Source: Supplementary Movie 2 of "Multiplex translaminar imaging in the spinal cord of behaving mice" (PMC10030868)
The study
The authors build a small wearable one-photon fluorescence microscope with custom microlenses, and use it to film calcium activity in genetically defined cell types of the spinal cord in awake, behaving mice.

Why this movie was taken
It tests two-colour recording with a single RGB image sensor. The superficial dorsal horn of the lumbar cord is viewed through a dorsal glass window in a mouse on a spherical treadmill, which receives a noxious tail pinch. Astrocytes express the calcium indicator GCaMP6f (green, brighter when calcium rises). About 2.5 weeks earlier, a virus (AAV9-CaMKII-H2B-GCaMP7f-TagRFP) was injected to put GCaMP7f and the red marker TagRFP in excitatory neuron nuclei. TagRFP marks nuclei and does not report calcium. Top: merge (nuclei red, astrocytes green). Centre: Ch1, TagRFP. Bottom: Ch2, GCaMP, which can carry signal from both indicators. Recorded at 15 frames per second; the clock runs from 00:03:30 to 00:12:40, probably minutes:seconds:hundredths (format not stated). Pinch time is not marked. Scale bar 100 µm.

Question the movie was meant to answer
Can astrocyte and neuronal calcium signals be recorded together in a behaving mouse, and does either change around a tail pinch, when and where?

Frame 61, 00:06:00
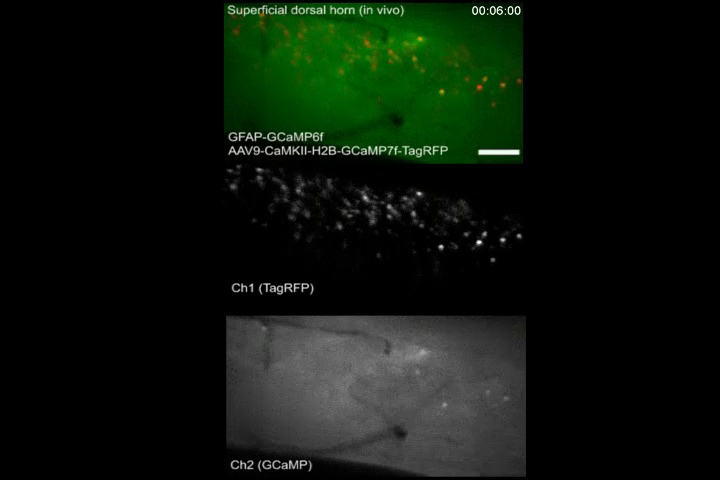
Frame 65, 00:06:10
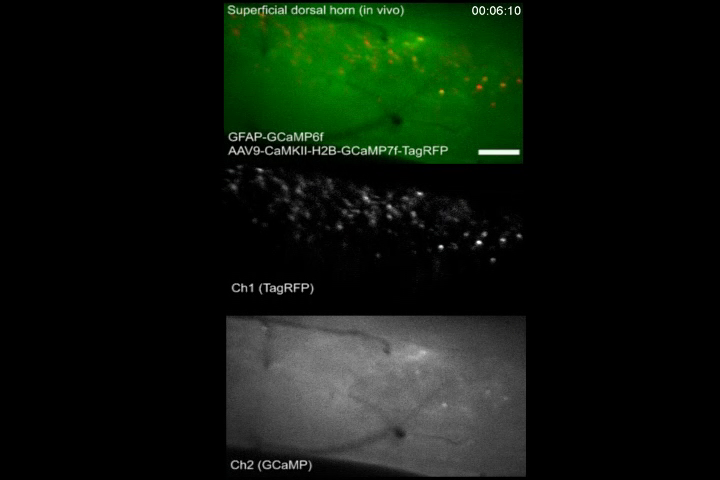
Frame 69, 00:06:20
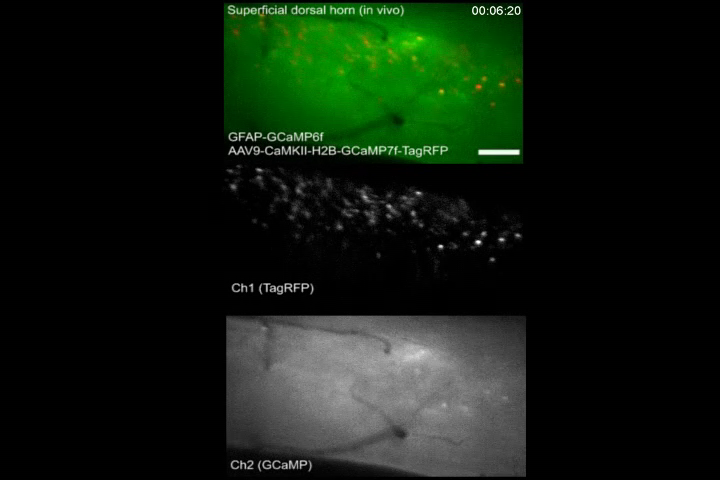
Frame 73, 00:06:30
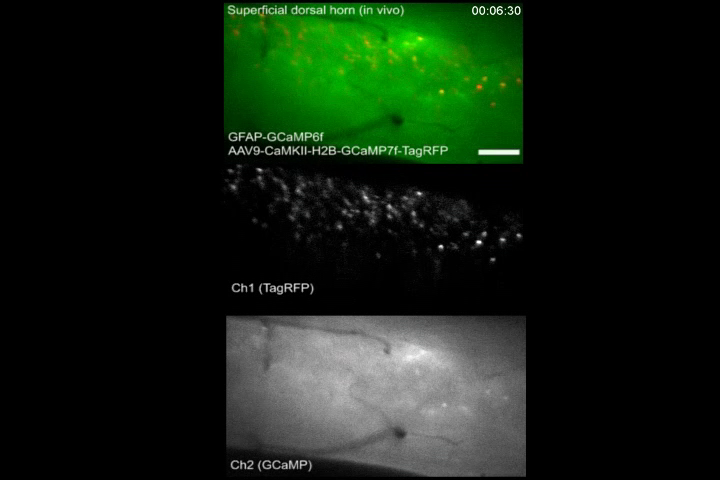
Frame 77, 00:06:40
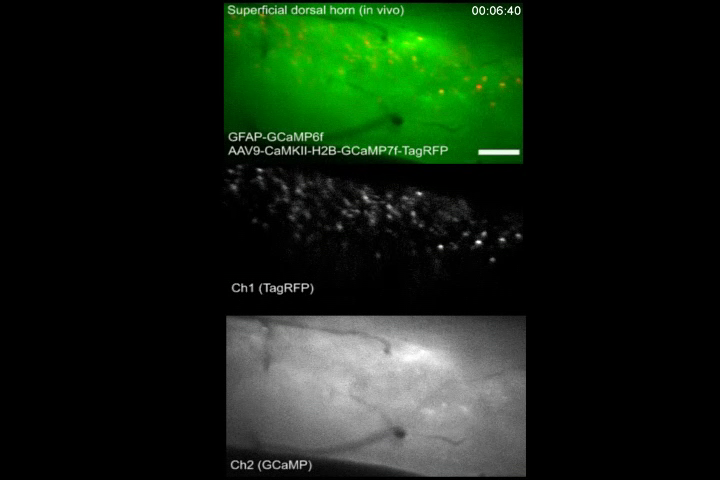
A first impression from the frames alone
Astrocyte rise is smooth, but its decay breaks into a mosaic of domains. Seen: at roughly similar overall GCaMP brightness, the rising field (about 00:06:00 to 00:06:10) is nearly even apart from compact nuclear spots and one streak. The falling field (00:07:40 to 00:08:25) is cloudy, with bright patches by the bent vessel, at the loop corner and beside the isolated neuron, and darker patches between them that recover earlier. TagRFP nuclei are readable at both times, so simple defocus explains this poorly. Inference: a shared trigger may start all astrocytes together, while each domain ends its calcium rise by its own rules (store refilling, remaining synaptic input, clearance). The notes mention uneven recovery but do not compare rise and decay at matched brightness.

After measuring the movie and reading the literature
Spinal astrocyte calcium fades less evenly than it rises
In one tail-pinch trial, calcium in the astrocyte layer of a mouse's spinal cord faded about a tenth of a second later in some cell-sized patches than around them; the effect is modest, the rise is uneven too, and similar lingering is already described in brain astrocytes.

Tests that could not be run come first: one pinch trial exists in this field, so recurrence over pinches is untested, and one-photon light does not resolve somata.

A noxious pinch raises calcium nearly everywhere in this dorsal horn view. The first reader saw an even rise and a patchy fall. The patchy fall is real; the even rise is not. With each pixel scaled to its own baseline and peak, and nuclei and vessels masked, the fall is only 1.2-1.4 times as uneven as the rise. Raw images exaggerate the contrast because rising light washes out resting texture, and two other measures gave no asymmetry or the opposite. The decay pattern is largely present by the peak, so the field does not suddenly break up.

Half-decay maps repeat between odd and even frames (r 0.93). Of 13 late-falling patches, 7 lag by 86-136 ms. Four of these overlap labelled neuronal regions, including the named vessel-bend and loop patches, so some neuronal light is likely there. Three are largely free of nuclei; one of them, beside the isolated neuron, also has a late-rising core. That leaves 2 of 13 as clean patches that fall late without rising late. Across the field, rise and fall lags are nearly unrelated (r 0.11). Nuclei keep their sharpness, against defocus.

At half peak the fall is more uneven in 4 of 4 astrocyte events, but weakly in the other pinch movie (1.10), and one running event reverses near the peak. The Tac1 neuron movie shows a larger asymmetry, with poorer frame matching, so this is not special to astrocytes. Kinetic spread accumulating on the slower limb explains part of it. In two runs in one mouse, fall maps recur above chance (r 0.17-0.34) and raw rise maps do not.

The likeliest biology, inferred, is that some astrocytes, or somata and thick processes, hold calcium slightly longer than their surroundings. PMC11089000 describes persistent somatic calcium in hippocampal astrocytes. Store refilling, residual input and clearance remain untested.

The source paper plots but does not discuss this: in Fig 2g and Supplementary Fig 5c all 13 astrocyte regions peak together, and region 9, beside the isolated neuron, has a longer tail.

Verdict: a modest single-trial feature and a spinal instance of known astrocyte heterogeneity. Independent decay domains are possible but not shown.

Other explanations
1. Generic accumulation of kinetic spread: any cell-to-cell spread in rates shows more on the slower, later limb. For: slope ratio of about 1.3 here (0.74/s vs 0.58/s) explains much of the 1.3-1.8 timing ratio; the large Movie 3 timing ratio (0.39 vs 1.62 frames) shrinks to 1.1-1.2 in value; Tac1 neurons show it too. Against: little link between rise and fall lags (r 0.11). Probability as a main contributor 0.45; compatible with the best explanation, and removes its special meaning.

2. Slow nuclear GCaMP7f from neurons in Ch2. For: 4 of 7 strong patches overlap TagRFP regions, including the named bend and loop ones; the patch at (36,194) leads by 122 ms and falls late, as a neuron would. Against: bend and loop patches lack the early rise; the asymmetry survives nuclear masking; fall pattern vs TagRFP -0.02 outside nuclei; matched difference maps vs red -0.07 to -0.20. The mask alignment is weak (r 0.20). Probability as main cause 0.15; likely part of the named patches.

3. Focus or motion as running stops (about 7 s on the figure axis). For: frame 106 jump in Ch1 sharpness. Against: nuclei equally sharp on both limbs; pattern grows smoothly. Probability 0.08.

4. Static expression, bleaching or display. Against: per-pixel scaling keeps the difference; bleaching is small (33.6 to 31.3) and the end-baseline map agrees at r 0.97. Probability 0.05 as main cause, but it inflates the visual impression.

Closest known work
Nearest: PMC11089000 (opened passages). Hippocampal astrocytes show synchronized global events, ROI-specific delays tied to somata, and, for strong arousal or LC stimulation, somata that persist far longer than gliapil. Same: global event, local persistence. Differs: hippocampus, two-photon, seconds to tens of seconds, with late somatic rise. Left as new: only a spinal, pinch-evoked, about 0.1 s example seen in one trial.

PMC4853475 (opened passages): pinch-evoked coordinated dorsal horn astrocyte transients, same lab; no rise/decay mosaic in the passages I read; not read in full.

PMC7758506 (opened passages): heterogeneous astrocyte calcium in awake cortex, by onset and compartment rather than decay.

PMC10278990 and PMC3468146 (abstracts only): process-to-soma spread with locomotion; sensory-evoked spinal astrocyte imaging. Not opened.

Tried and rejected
- End-of-movie baseline for the first dF/F measure: contaminated by lingering patches, and it reversed the result in dF/F; reported above.
- Relative-contrast change: equal on both limbs, dominated by washed-out resting texture; reported above.
- First Movie 5 numbers: wrong crop, replaced by a check, where the rise frames are still poorly matched.
- Matched-level values for Movies 3-5 in a check: a masking edge error inflated them; redone in a check.
- Symmetric patch selection: late-rise patches, 9; early-rise patches, 8, of which 5 are at least 75% nuclear. It showed that the patch beside the isolated neuron also rises late, so the earlier wording was narrowed.
- Patch recurrence between this movie and others was not tested: different mice or views.

